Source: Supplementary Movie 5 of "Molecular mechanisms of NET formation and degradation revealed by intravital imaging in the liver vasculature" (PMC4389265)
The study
The authors inject mice intravenously with methicillin-resistant Staphylococcus aureus (MRSA) and use spinning disk confocal microscopy of the exposed liver in living, anaesthetised mice to study neutrophil extracellular traps (NETs: DNA carrying histones and proteases) in the liver vessels (sinusoids).

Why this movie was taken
It compares two mice, both imaged 24 h after MRSA. Mouse A received only MRSA; mouse B received an antibody blocking von Willebrand factor (VWF) 30 min before MRSA. At imaging, both stains were infused through the jugular vein: Sytox Green for extracellular DNA (bright green; hepatocytes are also autofluorescent green) and AF647-anti-neutrophil elastase (NE) antibody (blue). The channels were recorded together but are shown separately: part I DNA, part II NE. Text cards separate sections. Recording about 10 min; a red clock is printed in the frames, its zero point not stated. Scale bar 20 µm. The arrangement and order of the two mice within each part are not stated.

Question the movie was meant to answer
Does blocking VWF change how much extracellular DNA and NE staining is seen in the liver vessels, and where?

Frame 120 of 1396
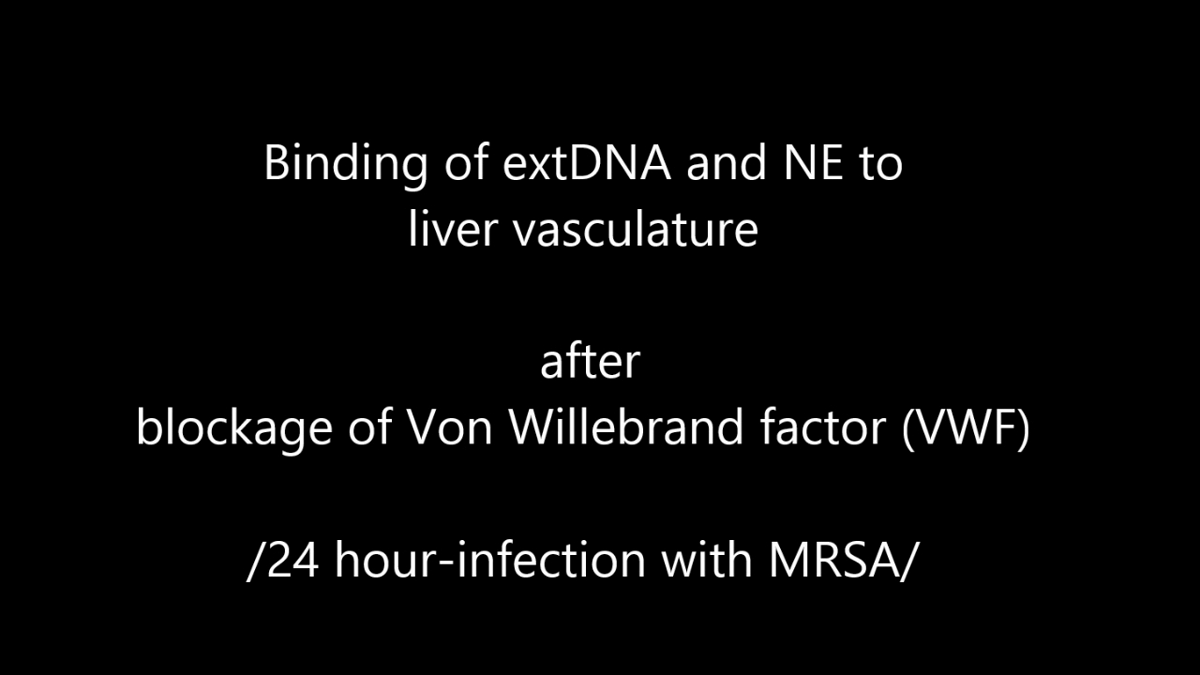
The liver filters blood through sinusoids, narrow, slow-flow capillaries lined by fenestrated endothelium, with Kupffer cells fixed on the blood-facing wall, running between plates of hepatocytes. Kupffer cells normally capture much of the circulating S. aureus, and neutrophils arrive and lodge in the sinusoids. Some neutrophils then release NETs, chromatin strands carrying histones and neutrophil elastase (NE), which can trap bacteria but can also injure the vessel wall.

To persist in flowing blood, this material needs an anchor. VWF, a multimeric glycoprotein that endothelium and platelets release when activated, is a candidate: other work shows it can bind DNA and histones (PMC7738460), so it could tether NETs to endothelium. The antibody was given 30 min before MRSA, so less DNA and NE at 24 h could mean weaker anchoring, but also altered platelet or neutrophil recruitment, less NET release or faster clearance. Sytox Green cannot identify the DNA's source, since dying cells also expose DNA; NE in the same places would favour NETs. Hepatocyte autofluorescence must be discounted.

The opening card shows no tissue, only the comparison: extracellular DNA and NE binding after VWF blockade, at 24 h of infection. Both livers are therefore a day into infection, but their vessels' state is not yet visible.

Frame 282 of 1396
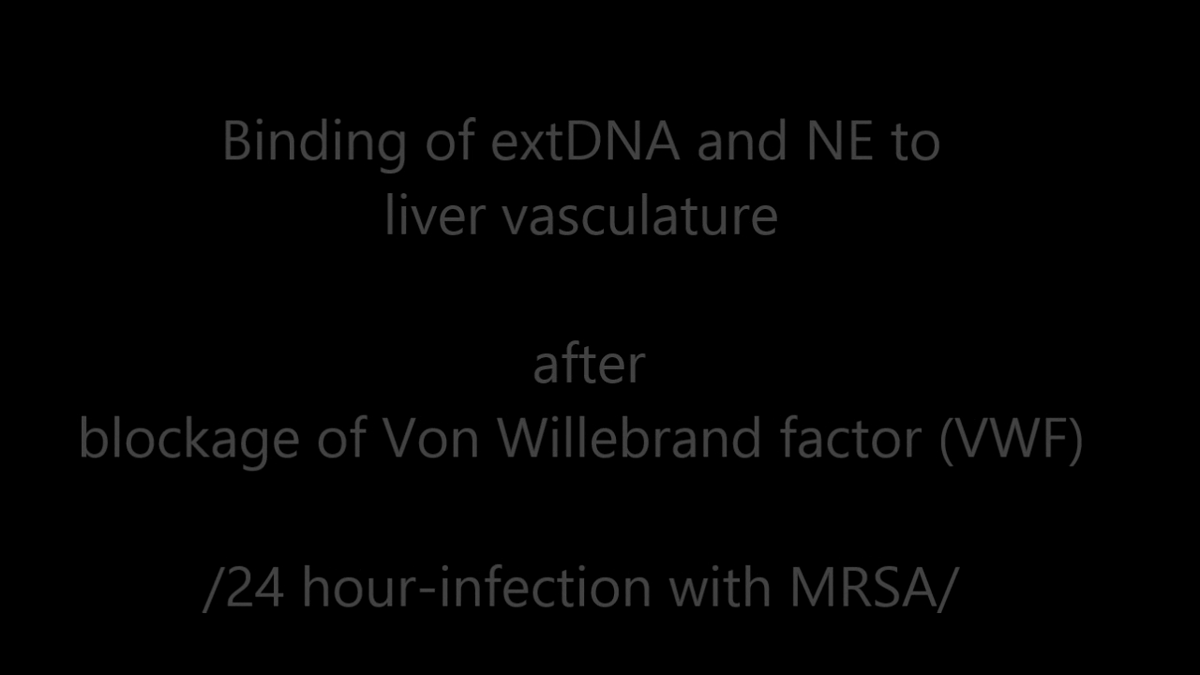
The livers are still out of view: only the title card fades here, so this interval says nothing yet about DNA or NE in either mouse, and the VWF-anchor idea is neither supported nor weakened.

When tissue appears, where the stains sit will matter as much as how much there is. Because both stains were infused at imaging, they report material present and accessible to blood a day into infection, not when it was released. If VWF tethers NETs to endothelium, MRSA alone should leave DNA and NE along the sinusoid walls, holding position against flow, and blockade should leave less of both. If NE instead stays in compact, cell-sized spots while wall-bound DNA falls, neutrophils probably still arrived but their NETs were not released or not retained. One field per mouse at a late time point could not separate those two possibilities.

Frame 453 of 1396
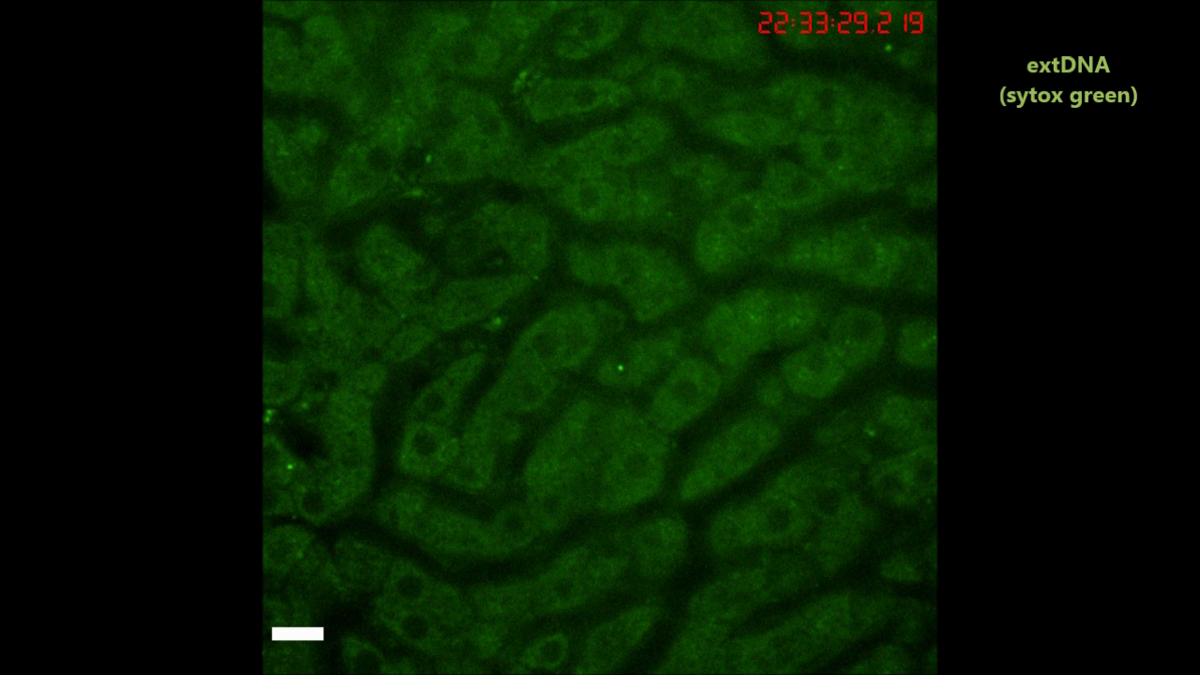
Mouse A, named on the card just before the tissue as the control given MRSA and nothing else, shows a liver whose basic architecture survives a day of infection. Hepatocytes still form continuous plates, visible by their autofluorescence, and sinusoids run between them as dark, branching channels. Many hepatocyte nuclei are dark too. Sytox enters only cells with broken membranes, so if the dye has already arrived, these hepatocytes are intact and there is no widespread necrosis in this field.

No clear extracellular DNA is visible yet. A few small bright specks or clusters lie along or beside sinusoids, mostly on one side of the field, with no long strands coating the walls. The specks could be NET fragments or debris from dying cells, but autofluorescent granules or cells would look the same. The dark vessels do not mean that NETs are absent, because the infused Sytox may not have reached or bound DNA here. If it is still arriving, wall-bound DNA should brighten in fixed positions, which this single tissue view cannot test.

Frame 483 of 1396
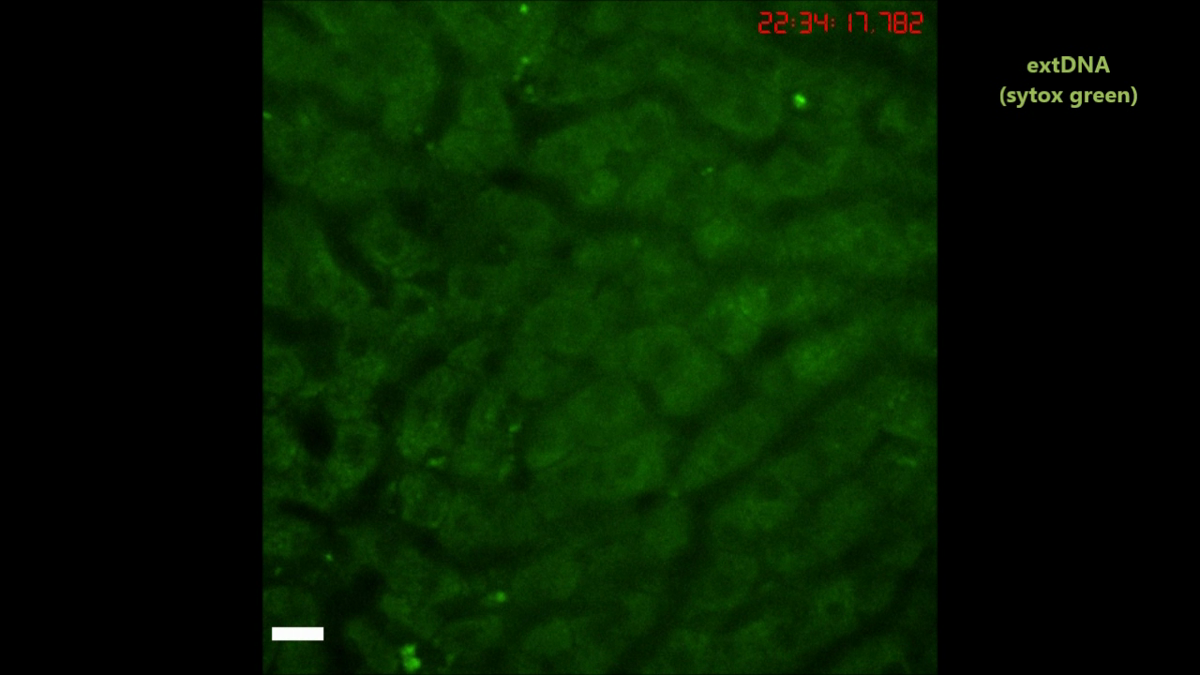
Mouse A's liver shows no release of new DNA here; a different depth of the same tissue comes into view. For the first 24 s the existing specks neither move nor clearly brighten and the tissue as a whole stays equally dim, so Sytox has not visibly arrived. Then, over about 6 to 12 s, hepatocyte outlines, nuclei and sinusoids all change or blur together while other bright bodies appear, which fits a focus shift rather than NETs forming in several places at once.

At this level, compact bodies roughly 5–10 µm across, plus smaller specks along sinusoid margins, stay put for the remaining 18 s or so, so they are probably lodged or attached rather than carried in the blood. Because no dye has visibly reached the vessels, they cannot be counted as extracellular DNA: autofluorescent cells or granules fit as well as dead-cell nuclei or clumped NET remnants. NE staining could help separate these.

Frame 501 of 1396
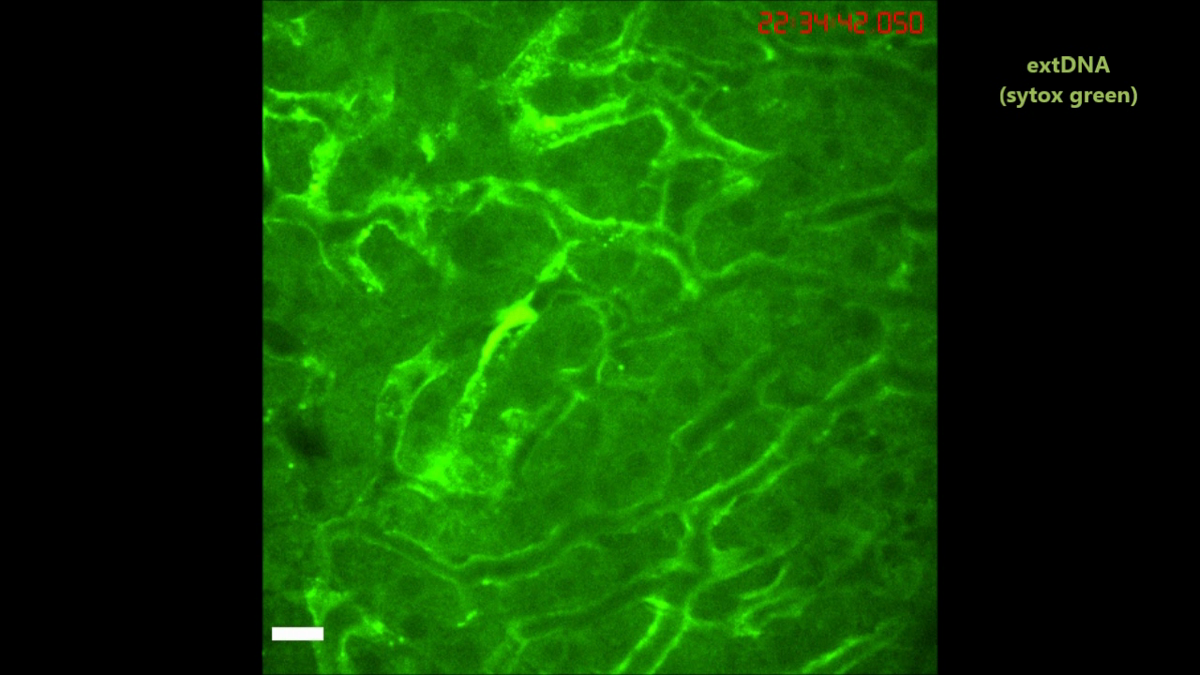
Infused Sytox has evidently just reached these sinusoids through the blood, revealing extracellular DNA that was already deposited there. Within 6 s a few vessel segments light up while their neighbours stay dark. By 12 s the focus has shifted, but over the next 12 s the same structures brighten in place, and lining appears along many more sinusoids. That is too fast and widespread for fresh NET release, and the staggered onset probably reflects the order of perfusion.

The DNA forms granular sheets and plugs in one group of sinusoids, while elsewhere thin lines edge dark lumens, as expected for wall-attached material with blood still passing. Its fixed position fits anchoring, though not specifically by VWF, and some of the faint lining could be nonspecific dye. The general haze also rises, so intensity is not a pure DNA measure.

Hepatocyte nuclei remain dark now that dye is present, better evidence that those cells are intact.

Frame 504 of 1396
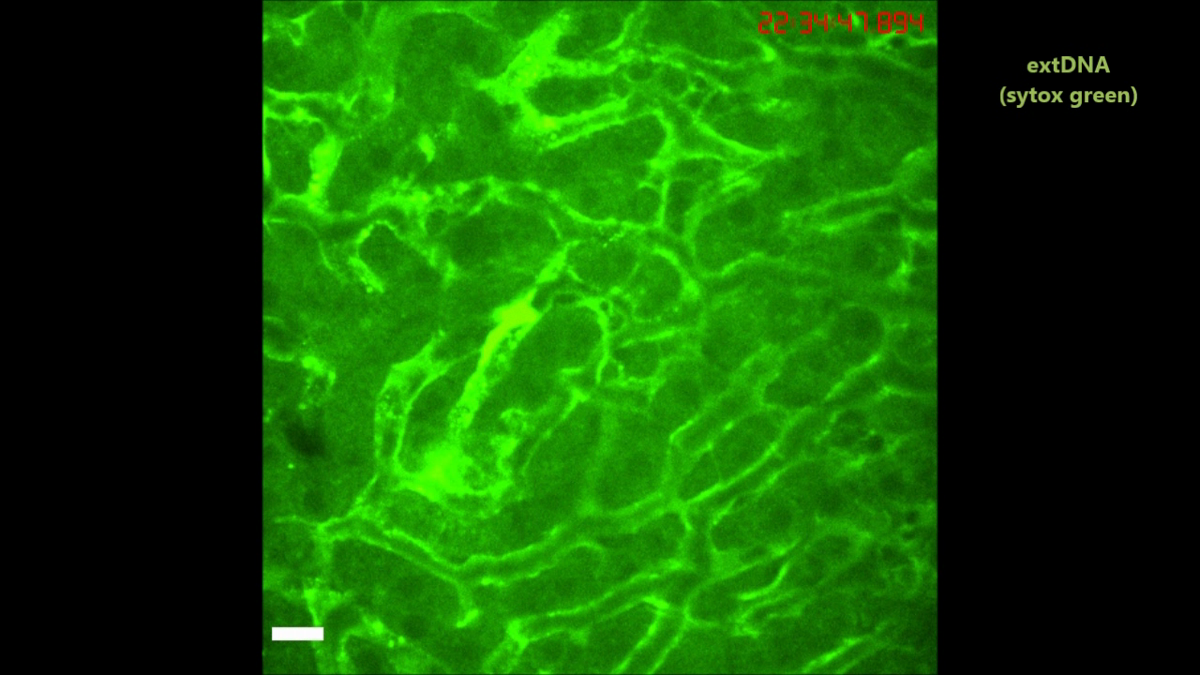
Infused Sytox is still spreading through the sinusoids and binding to material already on their walls. Over about 6 s the structures lit earlier brighten without moving, while sinusoids that were faint or unlined, especially on the side that lagged before, gain paired edges around darker lumens. This fits the staggered delivery proposed earlier; fresh NET release would hardly appear in so many vessels at once.

The stain now has two patterns. Granular, irregular plugs and sheets fill some segments, the better candidates for NET DNA, and they hold position as anchored or lodged material would. A thinner, smoother lining follows nearly every visible vessel. That uniformity makes me trust it less as NET material than I did before: some is probably dye held at the endothelium or in the space of Disse just behind it, although a thin DNA coat remains possible. NE along the same walls would help decide.

Hepatocyte nuclei are still dark, so those cells' membranes still exclude the dye.

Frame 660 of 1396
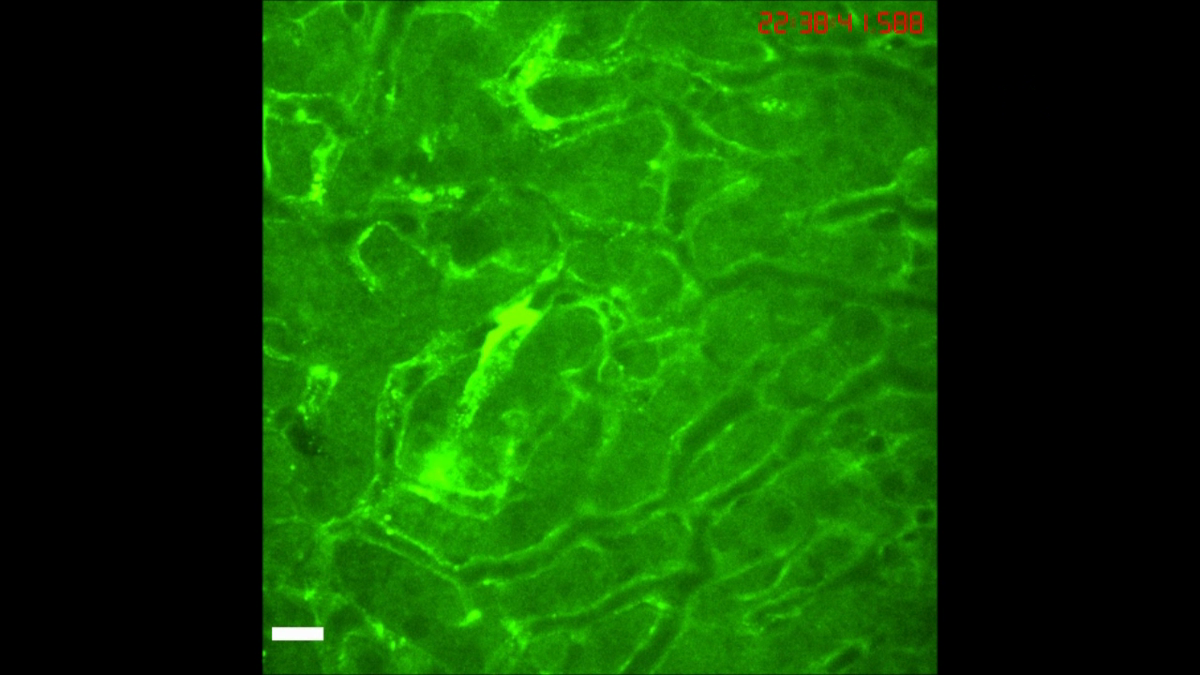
Mouse A's sinusoids now appear to be clearing loosely held Sytox while granular deposits remain visible. Staining peaks about 12 s into this nearly four-minute interval, then falls. The smooth lining thins or fades along many vessels, its contrast against the surrounding tissue dropping by nearly half, and lumens end darker than the hepatocyte plates, as expected if blood is carrying free dye away. This strengthens the suspicion that much of the uniform lining was weakly bound dye at the endothelium or in the space of Disse, though roughly half of it persists.

The large granular plug and several smaller clusters stay in place and remain the brightest structures. Beside the plug, a sinusoid that looked filled opens into a dark lumen with granules left inside or along its walls. That fits dense, anchored DNA, probably NETs, although dead-cell chromatin would also hold dye. The plug was saturated at its peak and dims too, so how firmly it keeps dye compared with the lining cannot be judged. Tissue haze falls only about 10%, so focus drift and bleaching probably explain little of the lining's loss. None of this shows NETs being degraded, and the anchor cannot be identified here.

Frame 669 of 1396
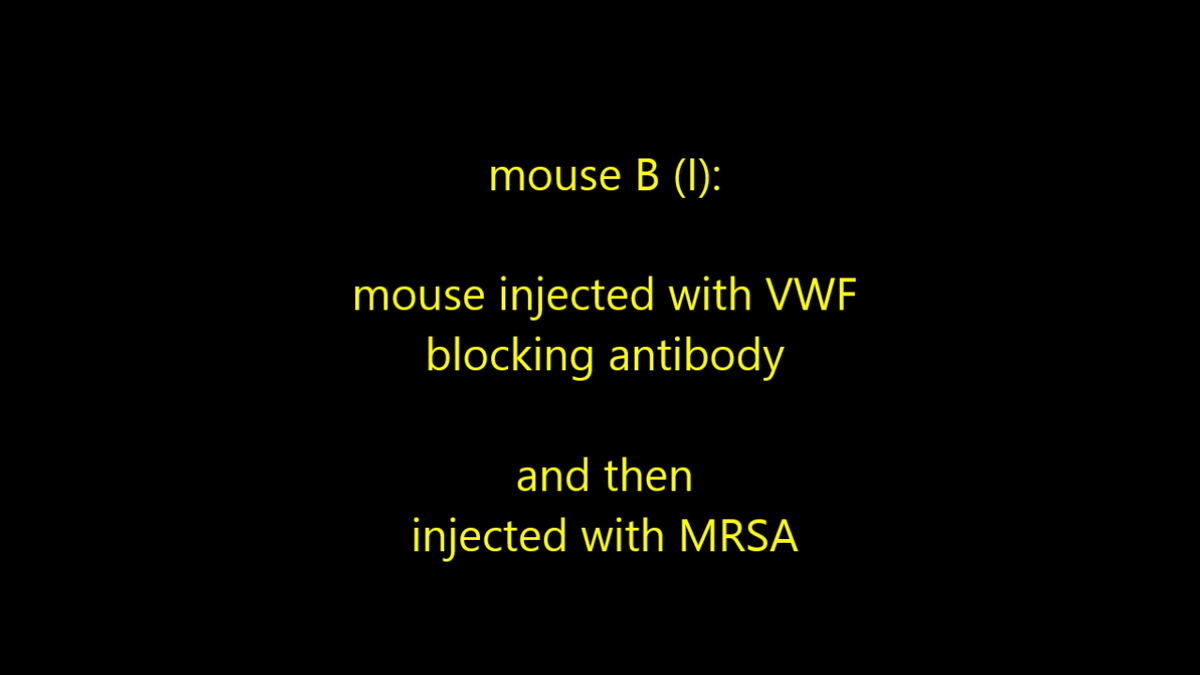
No tissue is in view, so the liver shows no new biology here. The card introduces mouse B, whose VWF was blocked before MRSA; the liver just seen was mouse A, MRSA alone. Mouse A's granular DNA plugs and clusters, still in place after the smooth lining faded, are therefore the baseline for an infection with VWF left unblocked.

Because mouse B's antibody came before the bacteria, this comparison asks whether VWF helps DNA accumulate over a day of infection. It does not ask whether blockade strips off deposits already in place. If VWF is a main anchor, mouse B should have fewer and smaller dense deposits once dye arrives. The smooth lining should still appear if it is mostly loosely held dye, and would also show that Sytox reached those sinusoids. Substantial plugs remaining would point to other anchors, incomplete blockade or DNA from dead cells.

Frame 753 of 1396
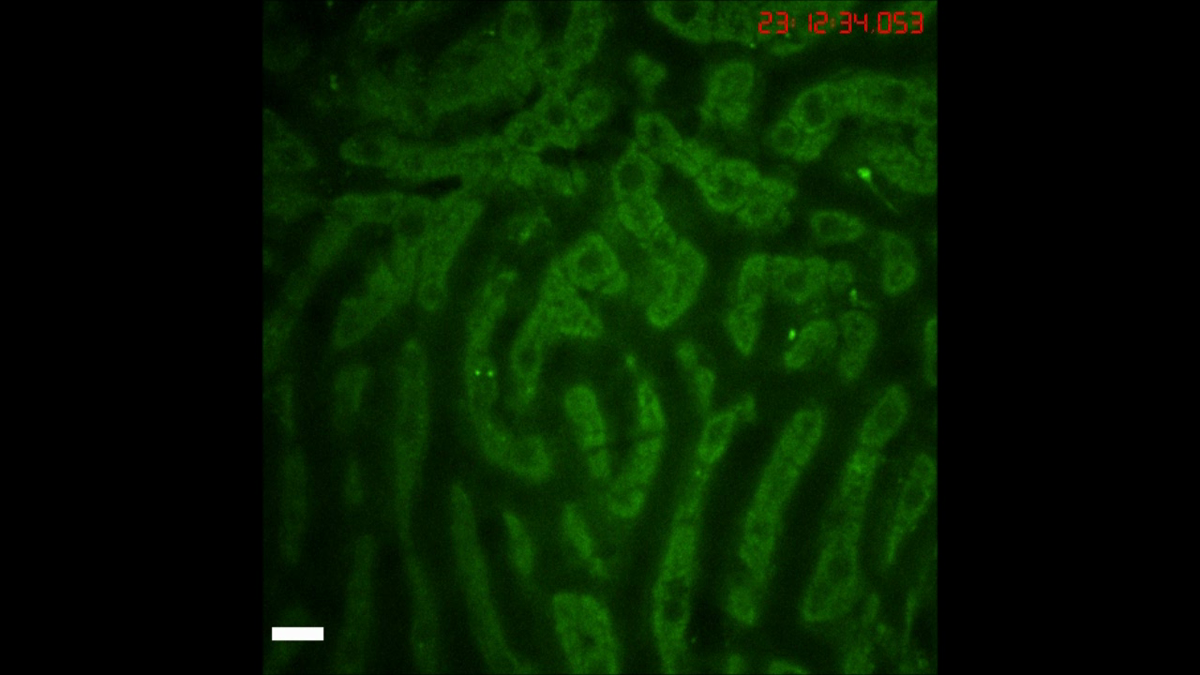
Mouse B's liver, a day into MRSA with VWF blocked beforehand, comes into view with intact-looking hepatocyte plates, mostly one cell thick, separated by dark sinusoids. No granular plugs or continuous wall lining are visible. This cannot yet be credited to VWF blockade, because the missing smooth lining suggests Sytox has not arrived; mouse A's vessels also looked dark before the dye came.

A few compact bodies stand out in or beside the sinusoids, one about 5 µm across with a thin tail roughly 15 µm long. It could be a DNA strand drawn out by flow, but before visible dye delivery an autofluorescent cell with a process is at least as likely. Paired specks inside one plate are probably hepatocyte granules.

Many channels are wide, near 20 µm in places. Dilation is possible, but so is a different depth or lobule region. The fair test comes when dye lining shows that these vessels are perfused.

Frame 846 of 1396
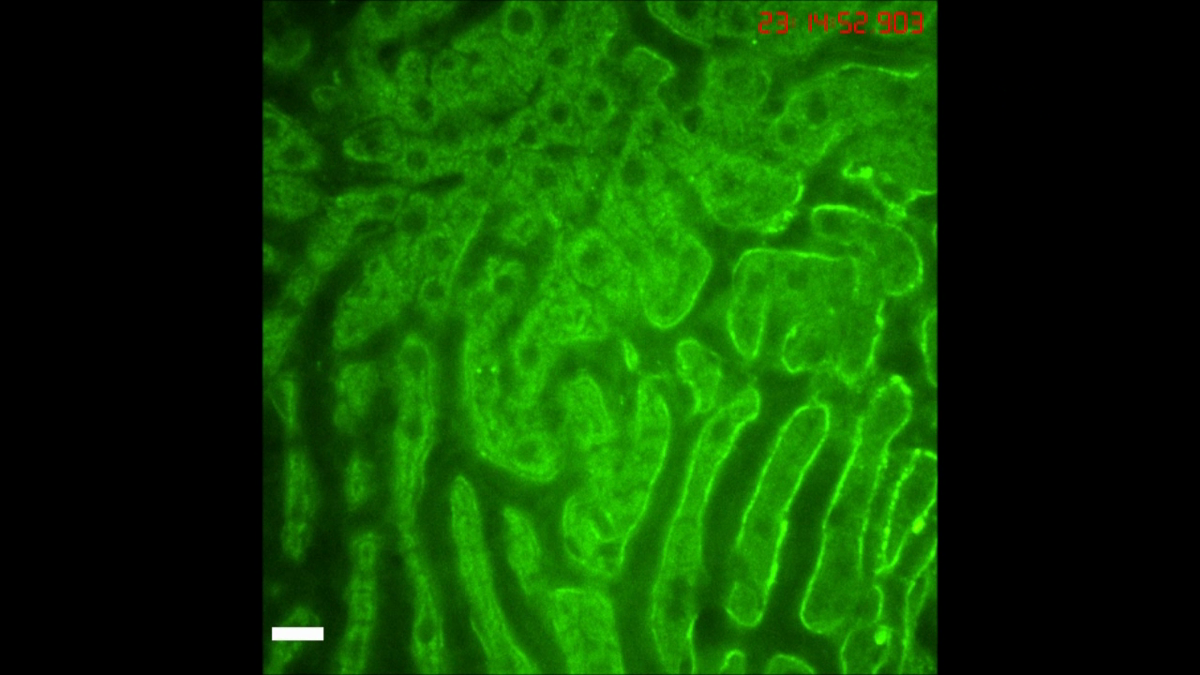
Infused Sytox has now reached mouse B's sinusoids, so its sparse DNA staining can be judged more fairly. Between 42 and 67 s into this interval, thin lining appears around the hepatocyte plates on one side of the field. It strengthens over the next 24 s and then largely plateaus, while the opposite side gains only faint edges, probably because dye delivery is uneven.

The lining is mostly smooth, with dark lumens between the plates, resembling the component in mouse A that faded by nearly half. A few beaded wall segments and compact bodies are brighter and hold position, so some DNA may remain, but no vessel-filling granular plug like mouse A's is visible: the largest dense patch covers about 60 µm², against several hundred in mouse A. This supports VWF helping dense DNA accumulate or stay, though reduced release remains possible and washout has yet to test these deposits.

The plates broaden and join as the dye arrives, implying a focus shift, so the wide channels I noted are weak evidence of dilation. Hepatocyte nuclei remain dark, suggesting intact membranes.

